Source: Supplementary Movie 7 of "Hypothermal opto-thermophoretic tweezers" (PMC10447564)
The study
The authors focus a low-power laser on a light-absorbing gold film to make a local temperature gradient in liquid, and test how particles and cells respond to it when the whole sample is at room temperature or cooled with a Peltier device.

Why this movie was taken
It is one of a set testing human erythrocytes (red blood cells) in solutions of different salt strength. Here the cells are in 0.7X PBS, which the authors call hypertonic. They are filmed with transmitted white light and a colour camera; no fluorescent marker is described. The green crosshair marks the centre of the 532 nm laser beam (0.34 mW). The gold-coated glass is chemically treated to limit cell sticking. One field of view is shown. The caption lists ambient (27 °C in the paper) and then sub-ambient temperature (4 °C); the first and last frames carry no temperature label, so where the condition changes is unsure. Frame interval and duration are not stated. Scale bar 5 µm.

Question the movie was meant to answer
How do erythrocytes in this solution move relative to the laser spot, and does their behaviour or appearance differ between the two temperatures?

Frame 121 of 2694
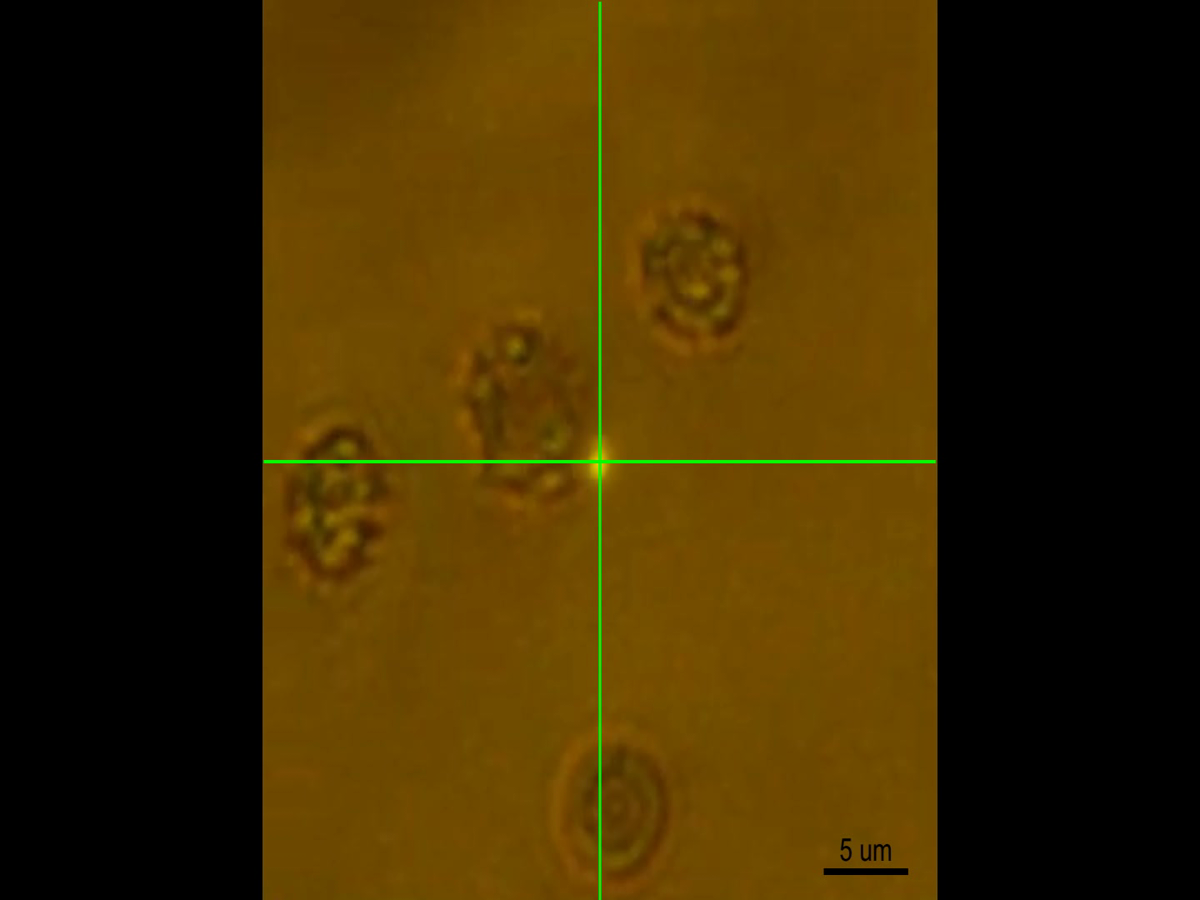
Human erythrocytes have no nucleus or motility machinery, so any travel here must come from outside forces: thermophoresis, flow, optical forces or Brownian motion. Each cell is a haemoglobin-filled bag whose bilayer is anchored to an elastic spectrin-actin skeleton. Water crosses quickly through aquaporin-1, so volume follows external osmolarity, while the balance of area between the bilayer leaflets and skeletal elasticity set the shape.

Three of the four cells are already crenated, with knobbly outlines and refractile bumps across their faces, which fits echinocytes. The lowest cell keeps a smooth rim and concentric shading, closer to a discocyte, though focus contributes to those rings. The authors call 0.5X PBS isotonic, so "hypertonic" here is relative to that series. Crenation fits it, and so does size: the smooth cell is about 6 µm across, against about 8 µm for cells in their 0.5X movie. High salt, raised pH, ATP loss and nearby glass can all produce spicules (PMC6474605), so osmotic shrinkage is likely but not proven. The shared elongation is display stretching, because the authors' spherical beads show the same 1.3-fold stretch.

The opening title reads "Repulsion at 27 °C" at 0.34 mW. The laser heats the gold film, making the liquid warmest at the spot. One crenated cell lies with its edge almost there, while the others sit several micrometres or more away. Repulsion could mean a move sideways or a lift away from the film, and a single frame can show neither.

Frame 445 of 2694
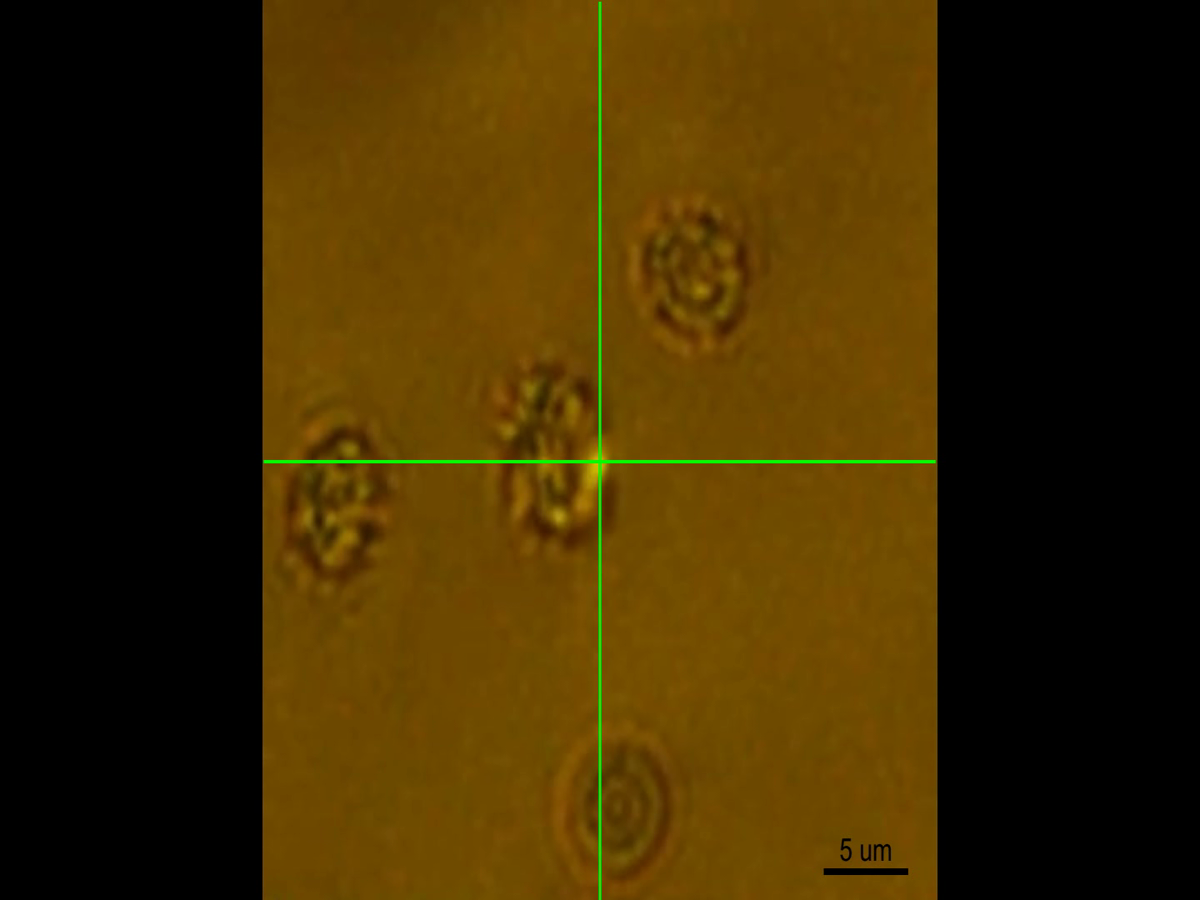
The crenated erythrocyte nearest the laser moves toward the heated spot, the opposite of what the "Repulsion" title leads one to expect in the plane of view. It holds nearly still at first, then slides roughly 2–3 µm, shifting sideways onto the spot late in the interval, until its edge overlaps the beam centre. The other three cells stay in place, so drift of the whole sample is unlikely. Their stillness fits a gradient that fades within a few micrometres, though sticking to the glass could also hold them.

The approach need not mean that the cell's surface is drawn to warmth. Inward flow along the heated gold, optical force once membrane meets the beam, or chance could each bring it in, even if thermophoresis pushes it away from the film. Thermo-osmotic slip toward the warm side is the other possibility.

As it moves, the cell looks narrower and its bumps rearrange into lengthwise ridges. Tilting or rolling of a stiff echinocyte explains this more readily than volume loss, although folding cannot be excluded. Its spicules persist and it shows no sign of lysis.

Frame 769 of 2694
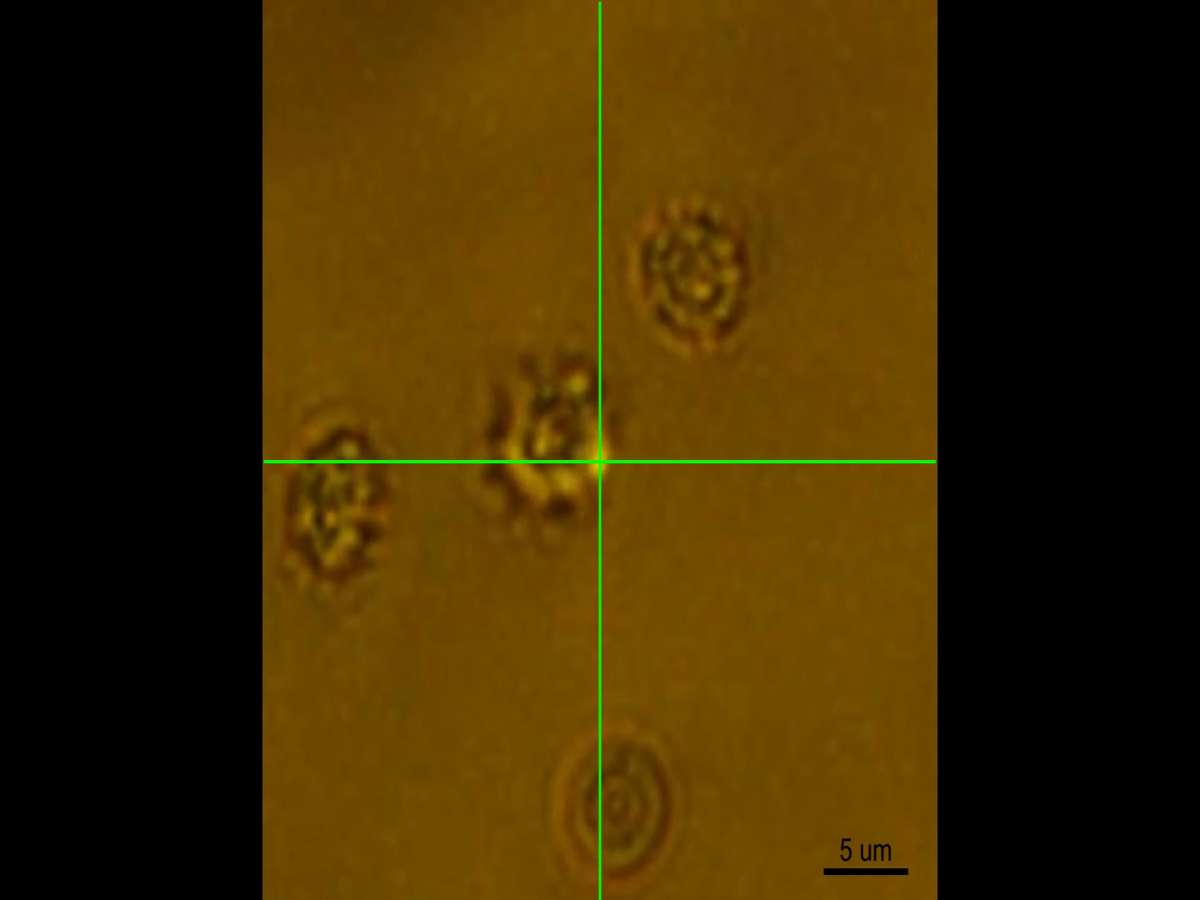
The crenated erythrocyte beside the laser is now turning over at the warm spot rather than being carried onto its centre. It narrows to a ridged, almost edge-on profile, with its near rim about 1 µm clear of the spot. It then swings back to a broad, spiculated face whose edge overlaps the beam again. Because the narrowing reverses with the spicules intact, this supports rolling of a stiff echinocyte over water loss or lasting folding.

Its outline and bumps also grow coarser and softer, while the other three cells keep the same sharpness, positions and surface patterns. Tilting accounts for part of that, but the cell has probably also begun to shift in height beside the heated film. A lift of this kind would fit the "Repulsion" title better than its sideways position does.

The near side sits in the steepest heating, so thermo-osmotic slip and flow along the gold probably push it unevenly and create a torque, perhaps with an optical contribution. Rotational Brownian motion is slow for a cell this size, but without a frame interval it cannot be excluded. The cell neither centres on the spot nor leaves it sideways.

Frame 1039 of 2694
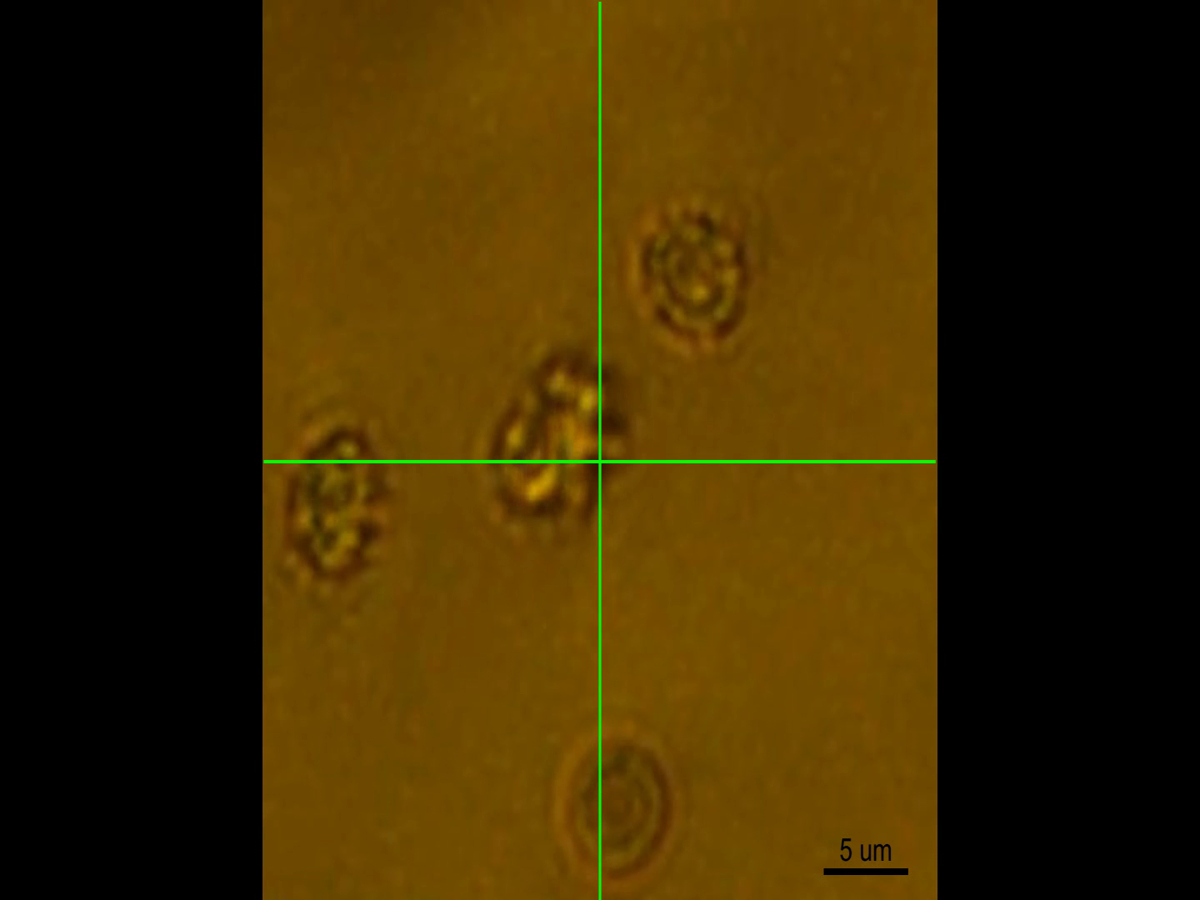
The crenated erythrocyte keeps turning at the edge of the warm spot and still does not centre on it. Its broad, spiky face first slides about 1–2 µm along and slightly away from the beam. It then tilts into a lobed, diagonal profile and narrows as it comes back, so its rim now crosses the beam centre. The bumps persist as they rearrange, so a stiff echinocyte presenting new sides again explains the change better than water loss, though some bending remains possible. Its thick, soft rim still sets it apart from its sharper neighbours, as expected if it sits at another height.

The glow at the beam centre, present through most of the turn, goes out abruptly shortly before the end. The cell's pose and the neighbours' focus do not change at that moment, and the glow was showing while the cell already covered the beam. The laser was therefore almost certainly switched off, and haemoglobin did not hide it. The local gradient should collapse almost at once, so motion from here on reflects Brownian motion, flow or adhesion.

The other three cells hold their places and shapes, showing no field-wide osmotic or temperature response.

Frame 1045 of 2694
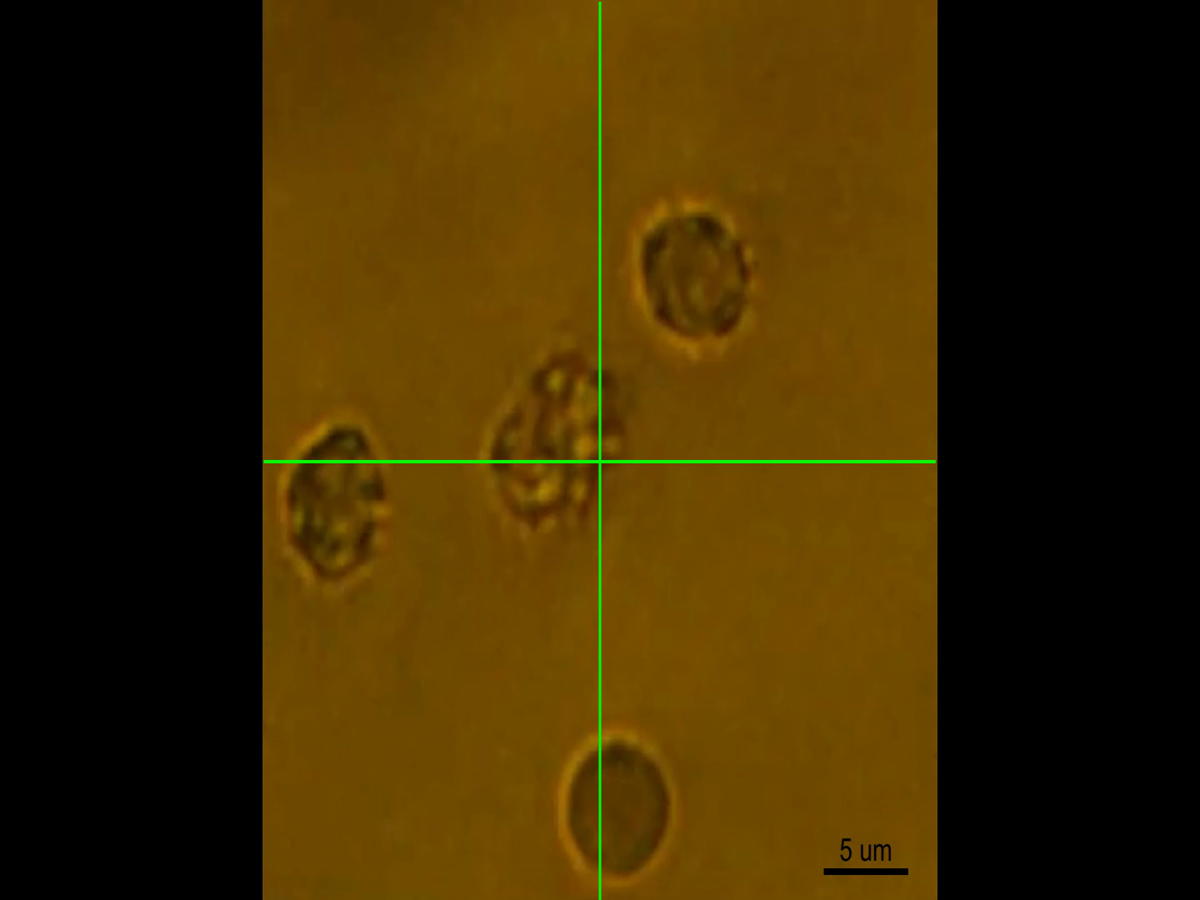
The erythrocytes themselves hardly change over these few frames. All four switch contrast almost together while keeping their positions and outlines, which points to a focal shift rather than simultaneous water movement or a membrane response.

The new focus shows cell shape better. The lowest cell loses its concentric rings and appears smooth and evenly dark, without obvious central pallor. My reading of those rings as discocyte-like was therefore weak: this cell could be a shallow disc or a more swollen, rounded one, and a side view would be needed to tell. The two outer crenated cells keep small projections at their rims, so their spicules are real, though defocus probably exaggerated the bumps across their faces.

The cell at the beam stays tilted, with fine spicules and lengthwise ridges. Its contrast still differs from its neighbours', perhaps because it sits at another height, as a less firmly held cell might. Smooth and crenated cells sharing one solution suggests that tonicity alone does not set their shape.

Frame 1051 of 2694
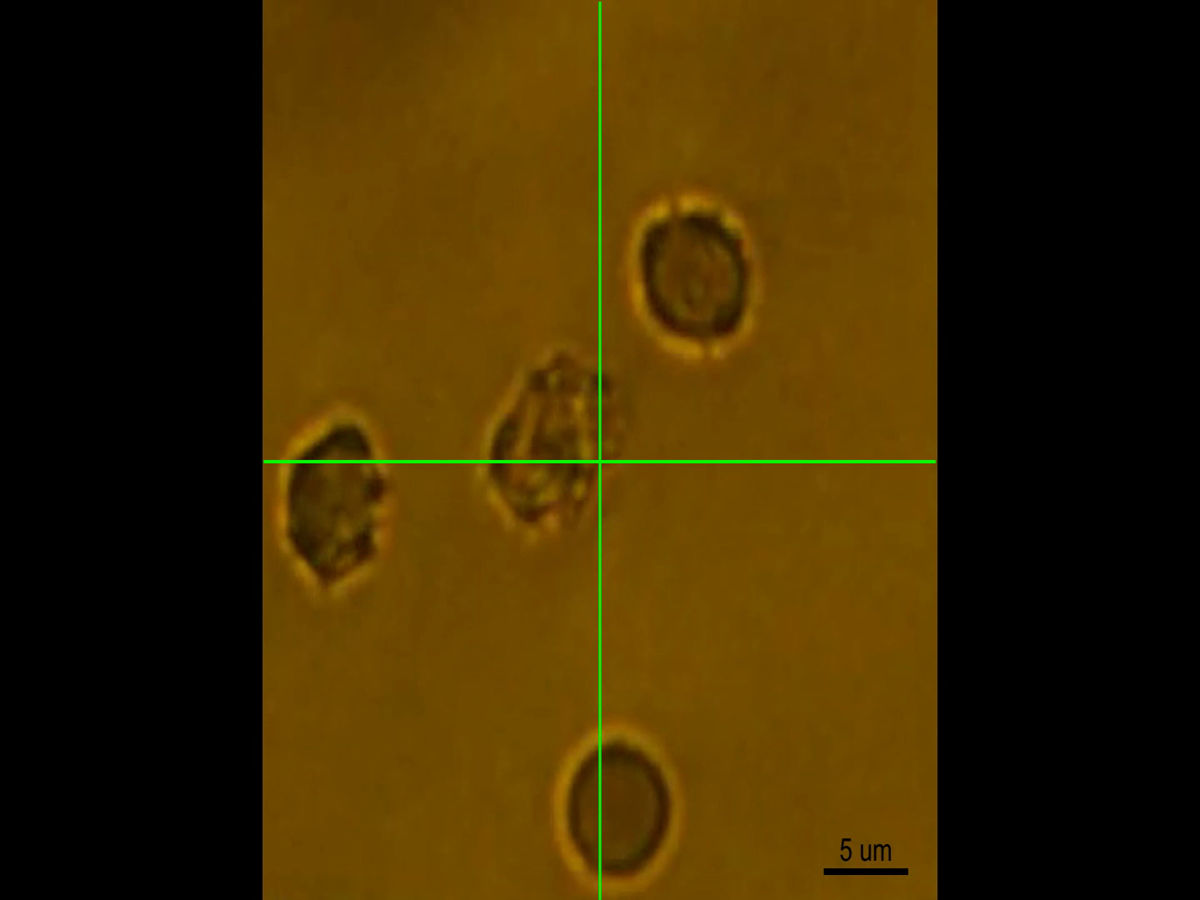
The erythrocytes stay where they are while focus continues to shift through them, so this interval says more about their three-dimensional shape than about a response to heat. All four remain dark-edged or strongly textured, which fits cells that still hold their haemoglobin, with no sign of lysis.

The cell at the beam keeps its lengthwise ridges and end spicules, but its laser-side margin fades while the opposite edge sharpens. That margin probably lies at a different height, which supports a tilted, stiff echinocyte, though a small further roll is possible.

The far-left cell is angular, with projections concentrated on its laser-facing side and lower end. Since it has not moved, uneven crenation or a slight tilt explains this better than local heating. The cell nearest the beam on the other side shows a mostly smooth face and a few short rim projections in this plane. Its face was bumpy a moment ago, and such a quick loss of spicules is unlikely, so the plane of focus probably hides them.

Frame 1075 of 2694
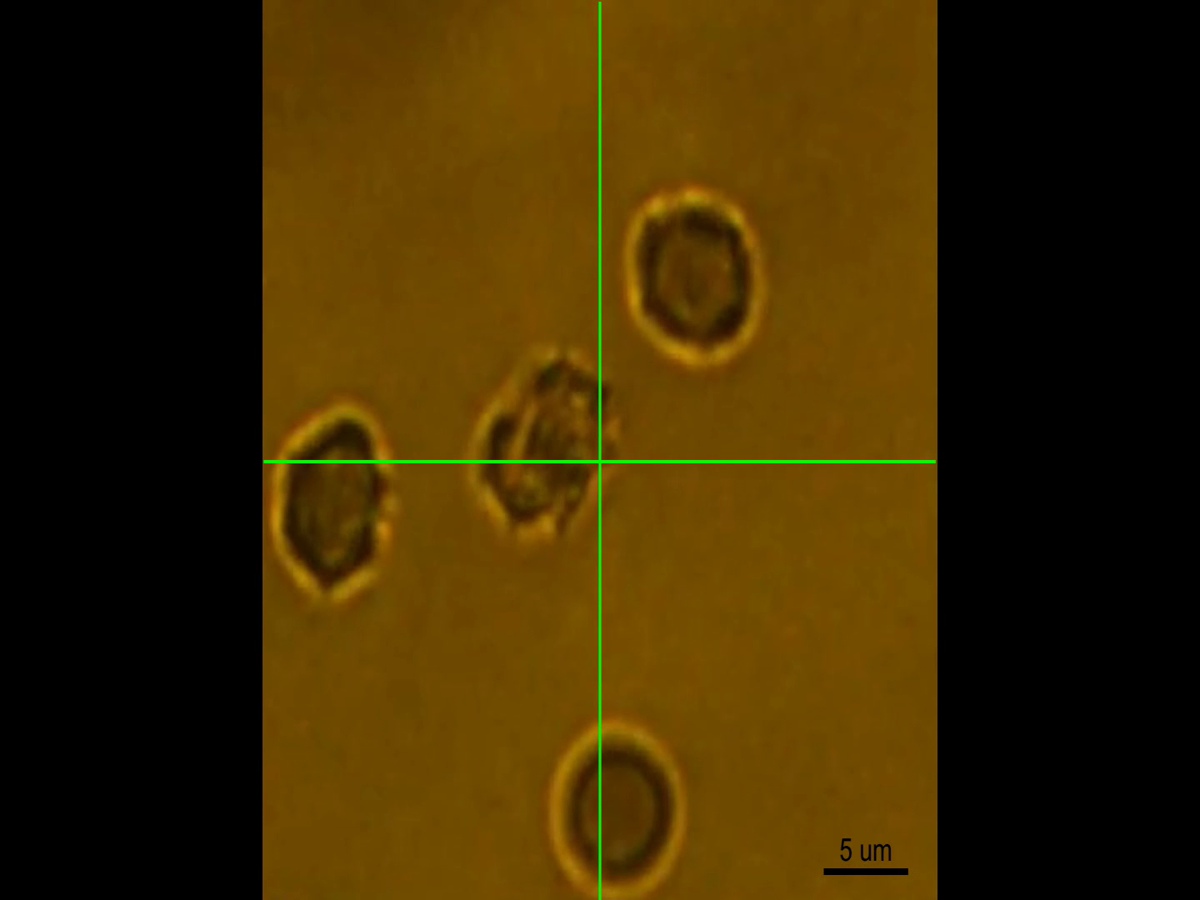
The erythrocytes neither travel nor visibly turn over this short interval, and the beam is still dark, so this is an unheated pause. The three outer cells keep their positions while their bright surrounds widen and their dark rims thicken together, which fits a continuing focal shift rather than simultaneous swelling or shrinkage.

The crenated cell beside the beam lags behind that shift: its interior stays textured and its bright surround stays thin after its neighbours have become dark with broad halos. It therefore probably lies at a different height from cells resting on the surface. A cell lifted while the laser was on could look like this, though its tilt also contributes.

It keeps the same pose, its lengthwise ridge separating the same lobes and its spicules still in place, as a stiff, spectrin-supported echinocyte would. The pause is too brief to show whether the earlier turning depended on heating or whether the cell has now caught on the glass.

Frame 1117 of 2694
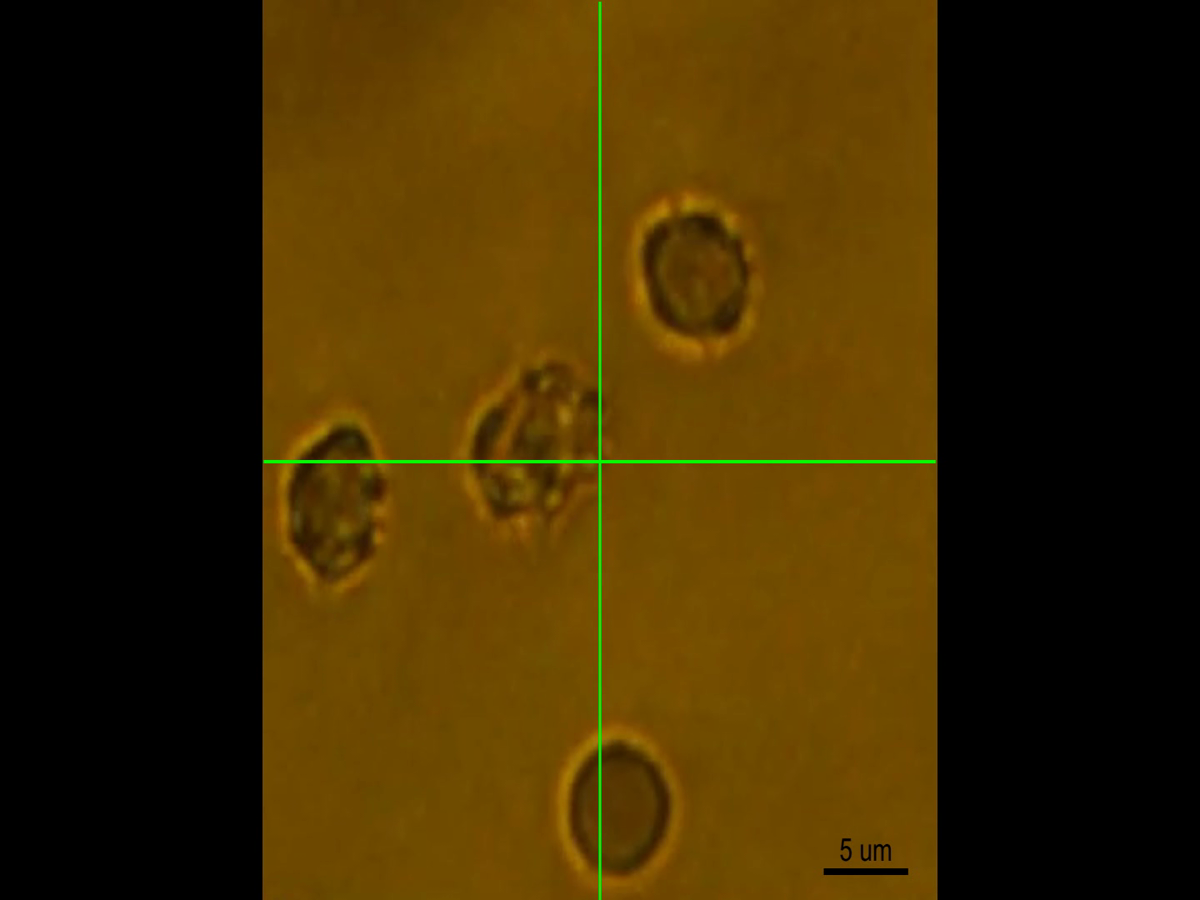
The crenated erythrocyte beside the beam is still loosely mobile. It creeps roughly 0.5–1 µm away from the beam centre, with its lengthwise ridge moving the same way, while the outer three cells hold their places. By the end its face looks broader, with more separate bumps and fine spicules at its lower end, so a slight roll is likely. This makes it less likely that the cell had caught firmly on the glass. With no glow visible at the beam, Brownian motion or weak flow could account for such a small step, and it cannot be credited to heat.

The bright surrounds of the outer cells widen and then shrink together, so focus overshoots and returns; osmotic swelling or shrinkage is not needed to explain it. In this plane the far-left cell shows bumps across its face as well as along its laser-facing rim, so its crenation is less one-sided than I suggested. The lowest cell stays smooth and evenly dark, and none shows lysis.

